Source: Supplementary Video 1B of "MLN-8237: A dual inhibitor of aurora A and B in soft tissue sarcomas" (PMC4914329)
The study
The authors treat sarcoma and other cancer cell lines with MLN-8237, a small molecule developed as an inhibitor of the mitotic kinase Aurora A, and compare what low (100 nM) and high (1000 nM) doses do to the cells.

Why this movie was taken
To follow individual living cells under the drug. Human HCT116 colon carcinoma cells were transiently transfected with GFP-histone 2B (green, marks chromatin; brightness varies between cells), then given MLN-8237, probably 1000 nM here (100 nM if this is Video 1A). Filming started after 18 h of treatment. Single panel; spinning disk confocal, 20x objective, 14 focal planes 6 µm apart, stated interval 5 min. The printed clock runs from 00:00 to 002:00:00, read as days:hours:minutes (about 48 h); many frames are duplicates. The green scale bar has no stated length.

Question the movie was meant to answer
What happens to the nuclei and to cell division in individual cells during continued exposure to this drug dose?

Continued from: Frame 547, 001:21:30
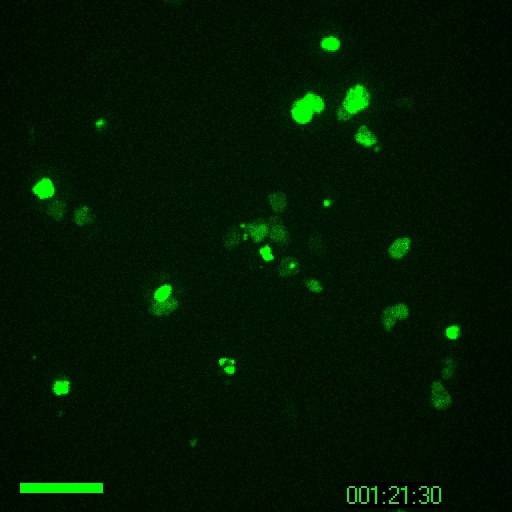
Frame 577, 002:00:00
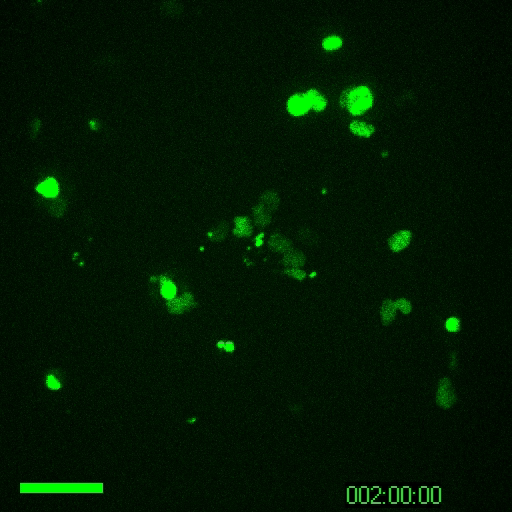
Apoptosis claims another upper-left cell, apparently without a long mitotic arrest. Its diffuse nucleus shrinks to a bright remnant between about 22:20 and 22:45, breaks up by 23:10, and only a few specks remain by 00:00. In the central cluster, the dead cell's dense mass sheds more fragments among its neighbours. The spot over the dim nucleus slides off its edge, so it was probably debris on the surface rather than taken up. The formerly looped cell's clumps consolidate into two small, dense bodies, also consistent with late death.

At lower right, the overlapping pair parts by 22:45 into the same two nuclei, of different brightness and uncondensed throughout, then they touch again; these are neighbours, not daughters.

Overall, surviving nuclei roughly double in projected area over the recording, and no convincing division was captured. Repeated probable slippage, lasting lobed nuclei and staggered deaths predominate. Growth without division fits cells copying DNA after failed mitoses, consistent with Aurora inhibition, although flattening also enlarges outlines, and chromatin alone cannot establish dose or ploidy.

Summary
These HCT116 cells, 18 h into MLN-8237 when filming began, continued to enter mitosis, but no candidate mitosis ended in convincing chromosome separation. Aurora A normally supports bipolar spindle assembly, while Aurora B corrects attachments and supports cytokinesis. Inhibiting either or both could produce this outcome; in U2OS cells the drug already reduced Aurora B activity at 50 nM [PMC4171625]. At 00:00, GFP-histone 2B nuclei are mostly compact, rounded and diffuse. In at least seven cells chromatin condenses, then reopens as a single nucleus, often notched or lobed, probably through mitotic slippage: upper left (about 01:30–03:45 and 11:35–15:45), the central trio (15:55–17:30), and several between 18:45 and 23:00. One formed a plate-like bar that reopened without parting.

On the second day the fates diverge. The cell left of the central cluster condenses by 001:13:10 and reopens after 001:14:55. A cell below it stays condensed from 001:10:45, shows three-armed and looped chromatin, stretches and recoils around 001:16:20, then appears to die. Deaths are staggered: upper right by 05:30, upper left from 17:35, bottom left by 001:11:00, and the multilobed central cell around 001:20:15. Surviving nuclei roughly double in projected area. By 002:00:00, lobed or enlarged nuclei sit among chromatin fragments.

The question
The movie answers this partly. During continued exposure, individual cells condense their chromatin, then usually either reopen it as one nucleus or die; no successful division was confirmed. Pairs that might suggest one, at lower right near 01:45 and at the far right after 001:01:00, are better explained by neighbours: in the second case the first nucleus lost no signal as the other appeared. The clearest slippage candidates are at 11:35–15:45, 15:55–17:30, 18:45–23:00 and 001:13:10–001:15:40. The frames at 17:35, 001:11:00 and 001:20:15 show the best evidence of death, and 002:00:00 shows the mixed outcome. Overlapping nuclei, saturated signal, changing reporter expression and the lack of membrane or spindle markers prevent firm counts of polyploid or binucleate cells. The companion movie also ends with enlarged, lobed nuclei, but its dose is not stated and there is no untreated control, so neither the dose nor the drug's specific contribution can be established.

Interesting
1. Time in mitosis does not simply set fate. One upper-left cell stayed condensed for about three and a half hours and reopened, while an upper-right cell condensed for a similar time broke up. In other antimitotic treatments, slippage and death behave as independent, competing pathways [PMC3006339]. Low confidence, from few cells. Cyclin B1 and caspase reporters across many cells would test this.

2. Some deaths seem to start from interphase. The four-lobed central cell kept its lobes for hours before fragmenting, and an upper-left nucleus collapsed from a diffuse state around 001:22:20. Delayed damage or p53 signalling is possible. After 24 h alone, this drug triggered little apoptosis in HCT116, where Bcl-xL restrains it [PMC9922828], so late deaths may mark that restraint failing. Moderate confidence in apoptosis, low in cause; compare p53-null HCT116 and a Bcl-xL inhibitor with caspase reporters, plus a vehicle control for phototoxicity.

3. Nuclei grew while almost none seemed to divide. Repeated DNA replication without division is possible, but flattening, overlap and rising reporter expression could contribute; several nuclei brightened for hours without condensing. Moderate confidence in the enlargement, low in ploidy. FUCCI imaging, a lamin marker and DNA content measured in the same cell would decide.

